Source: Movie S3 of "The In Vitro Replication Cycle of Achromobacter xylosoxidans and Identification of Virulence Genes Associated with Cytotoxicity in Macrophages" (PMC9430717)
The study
The authors infect J774a.1 mouse macrophage-like cells with A. xylosoxidans strain GN050, a clinical isolate, and follow the bacteria and the host cells over time. They also screen transposon mutants of the bacterium.

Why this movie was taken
It is the constant-antibiotic condition, paired with a movie in antibiotic-free medium. Cells were infected for 30 min (MOI 5), treated with antibiotics to kill bacteria outside cells, then kept in gentamicin and polymyxin B, which do not cross host membranes. Chloramphenicol was added to maintain the bacterial plasmid. Single merged view: bright field (grey); bacteria expressing sfGFP (green); propidium iodide (red), which enters damaged cells and stains their nuclei; blue is probably Hoechst 33342, the nuclear dye in the live-imaging methods, though the movie legend does not name it. Imaged every 15 min for 20 h; no clock is printed. Scale bar 25 µm.

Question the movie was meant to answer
When only bacteria inside cells are protected from antibiotics, do the macrophages' appearance, the propidium iodide signal and the bacterial GFP signal change, and if so when and where?

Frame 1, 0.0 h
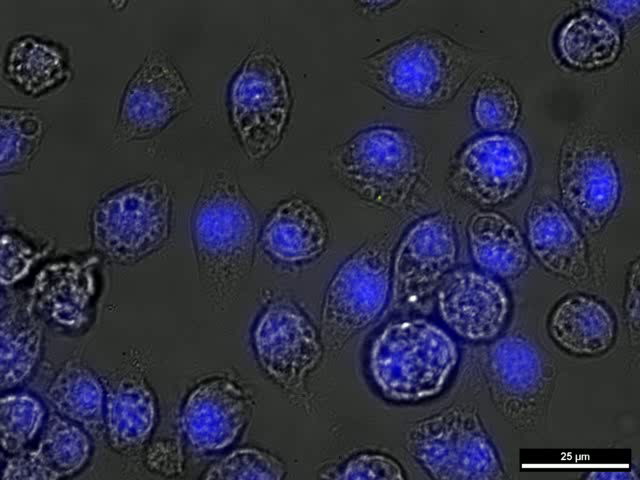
J774a.1 macrophages engulf bacteria into phagosomes, which normally acidify and fuse with lysosomes to kill their contents. Here the 30 min infection and antibiotic treatment should leave mainly engulfed *A. xylosoxidans* alive, because gentamicin and polymyxin B in the medium kill escapees but do not cross intact host membranes. The experiment therefore asks whether a sheltered intracellular population can persist, multiply and harm its host without growth outside. sfGFP reports bacteria, though it can outlast their viability for a time, and propidium iodide reports loss of host membrane integrity.

At the start, most macrophages look intact: their nuclei carry the probable Hoechst stain, none shows clear propidium iodide staining, and many are spread or spindle-shaped, with granular cytoplasm and some clear vacuoles. Others are rounded, which may reflect weak attachment, division or stress, and a few shrunken, rough-edged cells with little nuclear stain already look unhealthy.

Detectable bacterial load is very low. One tiny sfGFP spot lies in the peripheral cytoplasm of a macrophage just above the central cluster, consistent with one or a few engulfed bacteria, although a single plane cannot exclude surface attachment. Other cells may be uninfected or hold bacteria too dim or out of focus to detect. The vacuoles carry no visible sfGFP, so they are not evidence of infection.

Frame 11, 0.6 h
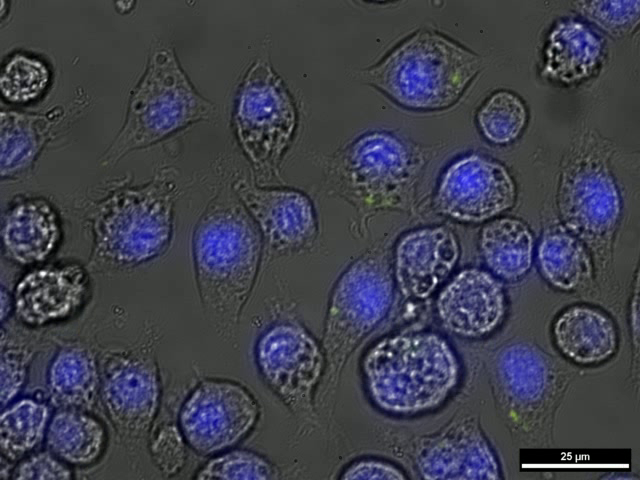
Intracellular bacteria are becoming detectable in more macrophages, while the hosts stay motile and keep their membranes intact. The macrophage with the first sfGFP spot now carries several along its lower edge. Small spots have also appeared beside the nucleus of the large spindle-shaped cell above it, in the elongated cell bordering the central cluster, and at the lower end of a flat cell to its right. This fits the earlier suggestion that some bacteria were too dim or out of focus to see. New infection from the antibiotic-containing medium is unlikely. Spots this few, over such a short interval, could reflect bacteria moving into focus or making more sfGFP as much as dividing, so growth is not yet shown.

No nucleus has clear propidium iodide staining. Several macrophages spread or extend processes, including the one that was rounded beside the central spindle-shaped cell, which suggests a working cytoskeleton. Vacuoles shift and enlarge in some cells without visible sfGFP, probably ordinary endocytic traffic.

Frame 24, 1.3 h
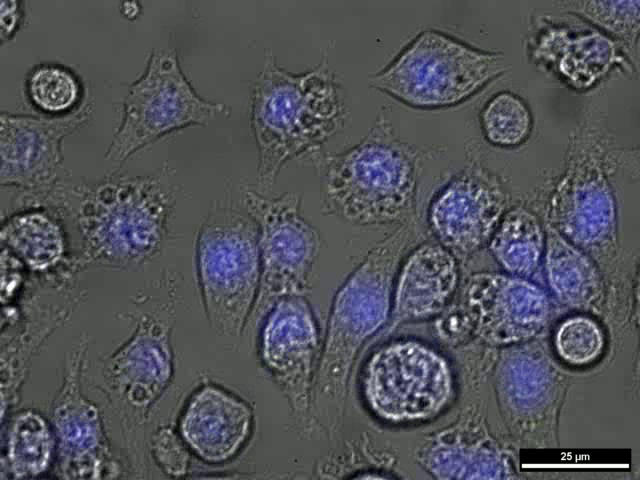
The macrophages neither visibly clear their bacteria nor let them multiply so far; sfGFP spots come and go instead. The flat cell right of the cluster keeps its spots at nearly the same brightness from 0.6 to 1.3 h, although the brightening bright-field background makes them look fainter in the merged view. In the cell above the cluster the spots almost vanish at 0.8 h, return at 1.1 h and vanish again, while those in the upper spindle-shaped cell and the elongated cell drop out by 1.1 h. Such on-off changes between successive images fit bacteria carried by moving phagosomes through a thin focal plane better than stepwise killing, although killing or acid quenching of sfGFP in some phagosomes remains possible. The spread of spots at 0.6 h was therefore not the start of sustained growth.

The host cells stay active. One round macrophage in the central cluster flattens and polarises, gathering vacuoles on one side of its nucleus. Vacuoles also enlarge in the cell left of the upper spindle-shaped one and ring several other nuclei, probably reflecting endocytic or macropinocytic traffic, since they carry no visible sfGFP. The cell right of the flat one contracts into a small sphere, while the ragged upper-right cell becomes more irregular, suggesting stress or detachment. Neither shows clear propidium iodide staining.

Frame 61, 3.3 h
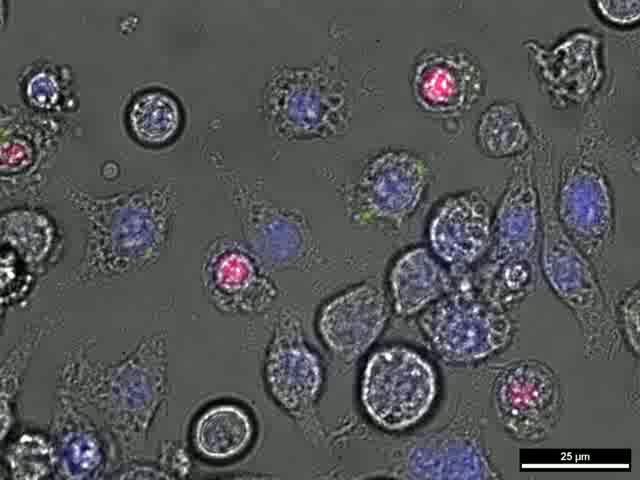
Macrophages are now dying by membrane rupture, although visible bacteria remain scarce. The first is the small sphere right of the flat cell: it breaks into blebs by 1.7 h and admits propidium iodide by about 2 h, with hazy sfGFP beside its nucleus by 2.5 h. The upper spindle-shaped cell rounds at 1.8 h and stains by 2.1 h, leaving a pale, granular cell body, and the left member of the adjoining pair stains at the same time. A cell at the left margin follows by 2.6 h. The flat cell below the central cluster rounds by 2.6 h and stains by 2.8 h. Such abrupt permeabilisation suggests lytic death, possibly pyroptosis, which other *Achromobacter* isolates trigger in human macrophages through their type III secretion system (PMC7614980), though the markers here cannot identify the pathway.

The upper spindle-shaped cell and the flat cell had both carried sfGFP spots, and the flat cell still holds one when it stains. A bacterial toxin or sensing of a few bacteria could kill without extensive growth, but drug or light stress remains possible. Other macrophages round up without staining. The cell above the cluster now holds three sfGFP spots, brighter together than at any earlier time, yet stays intact; the vacuolated left cell carries two small spots, and the elongated cell bordering the cluster regains one. Bacteria therefore persist in living hosts and may be starting to increase.

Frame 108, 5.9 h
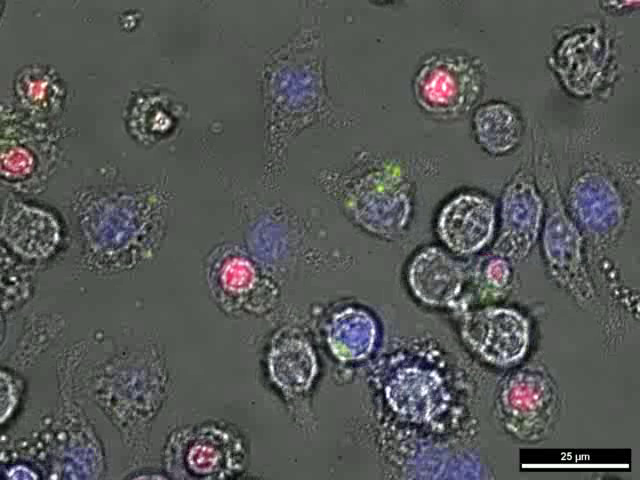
Bacteria are now building up in living hosts. In the macrophage above the cluster, peripheral sfGFP spots become a group of four on one side of the nucleus by 5.1 h, and their total signal roughly doubles over this interval. The cell rounds, then spreads again without propidium iodide staining, so its membrane still shields them from the antibiotics. This favours intracellular multiplication, though focus or renewed sfGFP production could contribute. The vacuolated left cell keeps two dimmer spots.

Death now often takes a second, apoptosis-like form. Two rounded macrophages below the cluster bleb abruptly by 5.1 h. The smaller is the elongated cell that carried sfGFP at 0.6 h and again from 2.8 h; it shrinks around a brighter nucleus yet excludes propidium iodide. Its single spot brightens more than twofold between 5.0 and 5.9 h, before any rupture, so bacteria may be multiplying inside the dying host, although rounding could also bring them into focus. The larger blebbing cell has only diffuse haze, so visible bacterial load does not predict death. A bottom-edge cell blebs at 4.6 h and stains within about 15 minutes, closer to the abrupt early ruptures than to slow secondary necrosis.

Two small, shrunken cells also stain, by 3.8 and 4.6 h. Hazy sfGFP around some dead nuclei may be leaked protein, autofluorescence or dying bacteria newly exposed to antibiotics.

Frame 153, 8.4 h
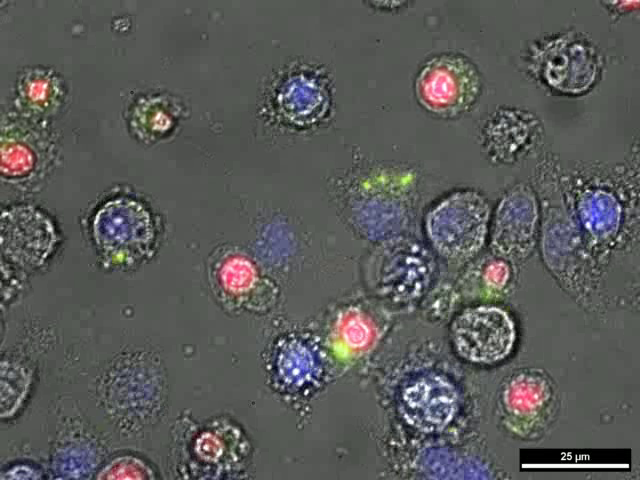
Apoptosis-like death is now spreading through the macrophages. The spread upper cell blebs abruptly by 6.1 h, the spindle-shaped cell below the cluster and one cluster member by 6.8 h, and a flat cell at the right by 7.4 h. Their nuclei become compact and bright yet exclude propidium iodide. None carries clear sfGFP spots, so undetected bacteria, secreted toxins or signals from dying neighbours could be responsible, as could drug or light stress.

The smaller blebbing, sfGFP-bearing cell takes up propidium iodide by 6.6 h, about 1.5 h after blebbing, supporting secondary necrosis. Its sfGFP patch then brightens and reaches about 3 µm across beside the nucleus. Rupture should admit the antibiotics, and sfGFP may brighten as an acidic phagosome neutralises, but the signal had begun rising before rupture, so continued growth is plausible.

Sheltered bacteria increase in two intact hosts. The vacuolated left cell's sfGFP more than doubles as its two spots become close pairs between 7.1 and 8.1 h, consistent with bacterial division; it then rounds up by 8.4 h, membrane still intact. In the bacteria-rich macrophage above the cluster, the spots form a bright peripheral row whose number stays at three or four while its total signal rises by about 40%, suggesting slow multiplication or continued sfGFP production within each clump.

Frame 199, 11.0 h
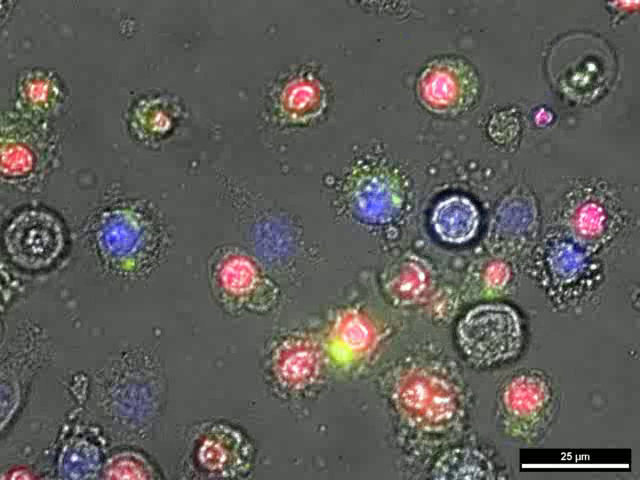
The macrophage that had kept its bacteria longest now dies in the apoptosis-like form. The host above the cluster retracts and rounds by 9.3 h, blebs by 9.6 h and condenses its nucleus by 10.2 h, and its distinct sfGFP row gives way to haze with several smaller, scattered spots whose combined signal falls by roughly 40%. It excludes propidium iodide, so antibiotic entry need not explain the dimming; bacterial dispersal, killing or focus might. The sfGFP-bearing left cell blebs by 8.6 h, as do two cells without clear sfGFP, in the cluster and at the right, by 9.8 h.

The earlier blebbing cells now reach secondary necrosis: the cluster member, the upper cell and the larger cell below take up propidium iodide between about 8.8 and 9.3 h, the right and lower spindle cells by 10.1 h. Each trails blebbing by roughly 2–4 h, unlike the abrupt early ruptures. The vacuolated upper-right cell blebs, then balloons by 10.8 h without clear staining, suggesting failing volume control.

The sfGFP patch beside one dead nucleus grows from about 3 to 5 µm across and doubles in area, although its host has been permeable for hours. Bacterial multiplication despite the drugs is the likeliest reason, since leaked protein should dim as it spreads. Elsewhere bacteria do not visibly grow in the medium. A few macrophages remain spread and unstained.

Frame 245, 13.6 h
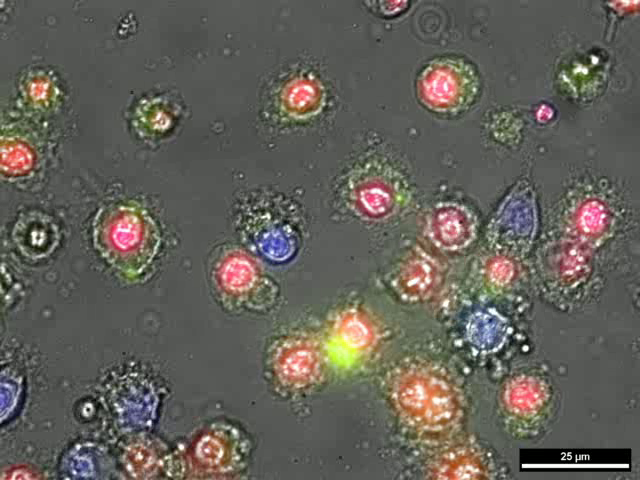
The remaining macrophages keep passing through the apoptosis-like sequence, and those that blebbed earlier now lose membrane integrity. The two sfGFP-bearing hosts take up propidium iodide, the left cell from 11.3 h and the one above the cluster by 12.3 h, each about 3 h after blebbing. The blebbed right-hand cell follows by 13.1 h. The round cluster cell swells slightly before staining by 13.3 h, consistent with secondary necrosis. The upper-right balloon collapses by 11.4 h, and a blebbed cell at the left margin swells and collapses by 12.1 h. Both take up only faint propidium iodide, perhaps because little accessible DNA remains.

New deaths continue: a flat central cell rounds, blebs and condenses its nucleus by 11.8 h, the large granular round cell blebs by 12.6 h, and the lower-left flat cell retracts and roughens by 13.6 h. None carries clear sfGFP spots. One tapered cell by the cluster stays unstained.

Host rupture has opposite outcomes for the bacteria. In the left cell the sfGFP spots lose more than half their signal within about an hour of staining, and the host above the cluster is left with one small spot, as expected if antibiotics now reach them, though leakage or focus could add. The bright patch instead widens from about 5 to 6.5 µm, nearly doubling its area, so its bacteria seem to keep multiplying where exposure should be lethal.

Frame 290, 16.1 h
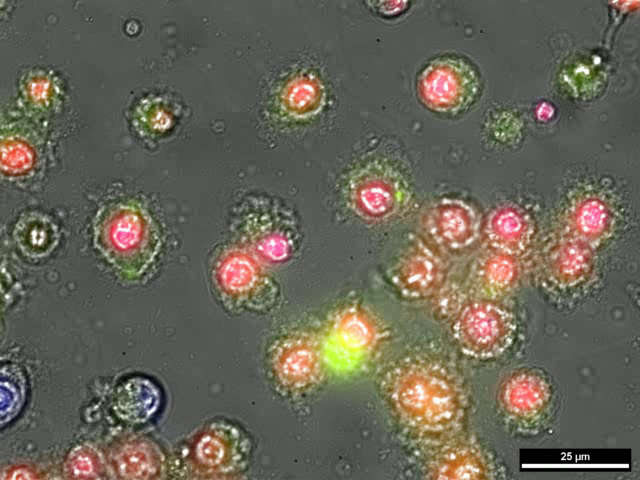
Almost the whole macrophage population has now died. The tapered cell by the cluster, the last to look healthy, rounds and blebs by 13.8 h and takes up propidium iodide by 15.3 h, a shorter delay of about 1.5 h. The large granular cell below it loses its blebs and becomes a smooth, rounder sphere by 15.1 h, probably through osmotic swelling, then stains by 15.6 h, about 3 h after blebbing. The flat central cell stains from 14.3 h, and a bottom-edge cell by 13.8 h. In other macrophages, NINJ1 drives this late rupture (PMC9754625), but it is untested here.

The lower-left flat cell condenses its nucleus by 14.1 h and balloons by 16.1 h, without clear propidium iodide staining, as does its rounded neighbour at the left margin.

None of these newly dying cells carries a distinct sfGFP cluster. The bright patch keeps widening, from about 6.5 to 8.5 µm, and its area rises by about 70%, so local bacterial growth continues among the corpses. Other small spots persist beside dead nuclei without spreading, and persistent sfGFP alone does not prove viability. Host death therefore releases no general outgrowth into the medium, only this one expanding focus.

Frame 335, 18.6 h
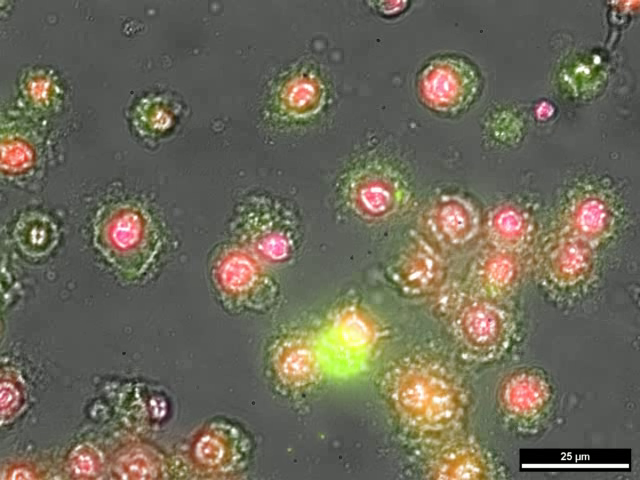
The last two macrophages that still excluded propidium iodide now lose their membranes, while sfGFP accumulates around one dead host. The left-margin cell takes up propidium iodide by 16.6 h. Its ballooned neighbour collapses between 16.8 and 17.1 h, leaving a small, weakly stained nucleus, about 3 h after nuclear condensation. This again fits secondary necrosis, with rupture ending the swelling.

The bright sfGFP patch beside the dead nucleus widens steadily, from roughly 8 to 12 µm, nearly doubling its area again, and its halo strengthens. Leaked sfGFP should dim as it spreads, so this favours bacteria multiplying within or around the corpse, perhaps shielded by debris or tolerant of the drugs; the saturated signal and its glow may exaggerate the width somewhat.

Outgrowth remains local: the small spot above the cluster persists without expanding, and the left cell's lower sfGFP fades. A few specks with sfGFP and red signal appear on the substrate from 16.8 h, possibly permeabilised bacteria or debris, and do not multiply clearly.

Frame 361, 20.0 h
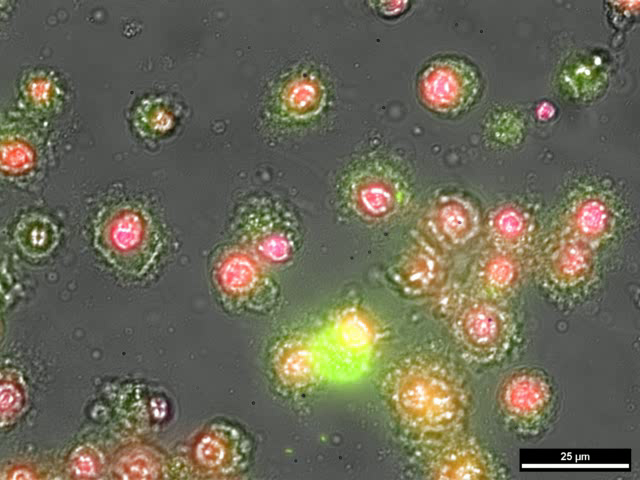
The macrophage population is now essentially dead, and one bacterial focus keeps expanding among the corpses without slowing. The sfGFP patch beside the dead nucleus widens by about 2 µm in 1.5 h, to 13–14 µm, and gains roughly 40% in area; it extends furthest toward the neighbouring dead cell, until it fills the gap between them. Its edge now advances at least as fast as at any earlier stage, which fits a packed bacterial mass still growing, probably sheltered by debris or drug-tolerant, though continued sfGFP production and glow from the saturated centre could add to the apparent size.

Elsewhere the bacteria do not visibly grow. The spot above the cluster stays small, and the specks on the substrate remain few. The dead macrophages hold their shape and propidium iodide staining, as expected once membranes have failed and active remodelling has stopped.

Over 20 h, then, macrophages die almost completely. Bacteria increased modestly inside a few hosts while these were intact, but after rupture only one site kept expanding. Widespread bacterial growth in the medium is therefore not needed for this death, but without an uninfected control this movie cannot separate intracellular bacteria or their toxins from drug or light stress.

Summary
J774a.1 macrophages engulf *A. xylosoxidans* into compartments that gentamicin and polymyxin B should not reach while the host membrane holds. At 0 h most hosts are intact and sfGFP is barely detectable. A few intracellular spots appear by 0.6 h and then come and go, probably as bacteria move through focus. From about 2.0–2.8 h several macrophages abruptly take in propidium iodide, suggesting lytic death. From about 5 h an apoptosis-like sequence dominates: cells bleb, condense their nuclei, then become permeable 1.5–4 h later, typically about 3 h. Bacteria increase modestly inside a few hosts whose membranes still hold: the cell above the cluster (to about 8.5 h), the vacuolated left cell (to about 8 h) and the elongated cell that blebs at 5.1 h. All three hosts later become permeable. By 16.1 h nearly all macrophages have lost membrane integrity, and the last two follow by about 17 h. Most sfGFP spots fade once their hosts rupture. The patch in the former elongated cell, permeable by 6.6 h, instead widens from about 3 µm at 8.4 h to 13–14 µm at 20.0 h, probably through bacterial growth.

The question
Yes, all three change. Macrophages go from spread to rounded, blebbed and fixed in shape (0.0, 8.4, 16.1 h). Propidium iodide marks a few nuclei at 3.3 h and almost all by 20.0 h. Distinct sfGFP foci brighten in few hosts, including the living cell above the cluster (3.3, 5.9, 8.4 h); only one keeps expanding, beside a dead nucleus (8.4, 11.0, 13.6, 16.1, 20.0 h). The movie clearly shows host death without widespread visible bacterial growth outside cells. In the paired antibiotic-free movie, macrophages also die almost completely, but bacteria form dozens of foci beside corpses and on the substrate, covering about ten times the bright sfGFP area by 20 h (one field each). Constant antibiotics therefore appear to suppress outgrowth without preventing death. The movie answers only partly whether sheltered bacteria are responsible: most dying cells lack distinct sfGFP, a single plane can miss bacteria, and no uninfected, drug- and light-exposed control appears here.

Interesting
First, macrophages die in two tempos: abrupt permeabilisation, or blebbing with delayed rupture. I am confident of the timing, but not the pathways. In human macrophages other *Achromobacter* isolates cause type III secretion-dependent pyroptosis (PMC7614980), and GN050 mutants lacking that system or the ArtA adhesin are less cytotoxic (PMC10353400). Caspase-1 and caspase-3 reporters, with gasdermin D or NINJ1 knockouts, would test pyroptosis and secondary necrosis.

Second, visible bacterial load predicts death poorly. The bacteria-rich macrophage outlives many neighbours without clear sfGFP. Undetected bacteria, secreted toxin, bystander signals or drug stress could explain this; chloramphenicol can inhibit mitochondrial translation. Confidence is moderate. Three-dimensional imaging, uninfected drug-treated controls and toxin or secretion mutants would help.

Third, one focus expands for over 13 h after its host becomes permeable, its area roughly doubling every 2.5–3.5 h, while bacteria in two other hosts fade around rupture. Growth is likely but unproven. *A. xylosoxidans* is often intrinsically aminoglycoside-resistant through efflux (PMC8996194), so polymyxin B may do most of the killing, yet polymyxin-resistant subpopulations are common in clinical isolates of the genus (PMC9927164); debris or aggregation could also blunt it. Measuring GN050's susceptibility, labelling bacterial synthesis, tracking polymyxin penetration and plating recovered foci would separate resistance, shelter and lingering sfGFP.

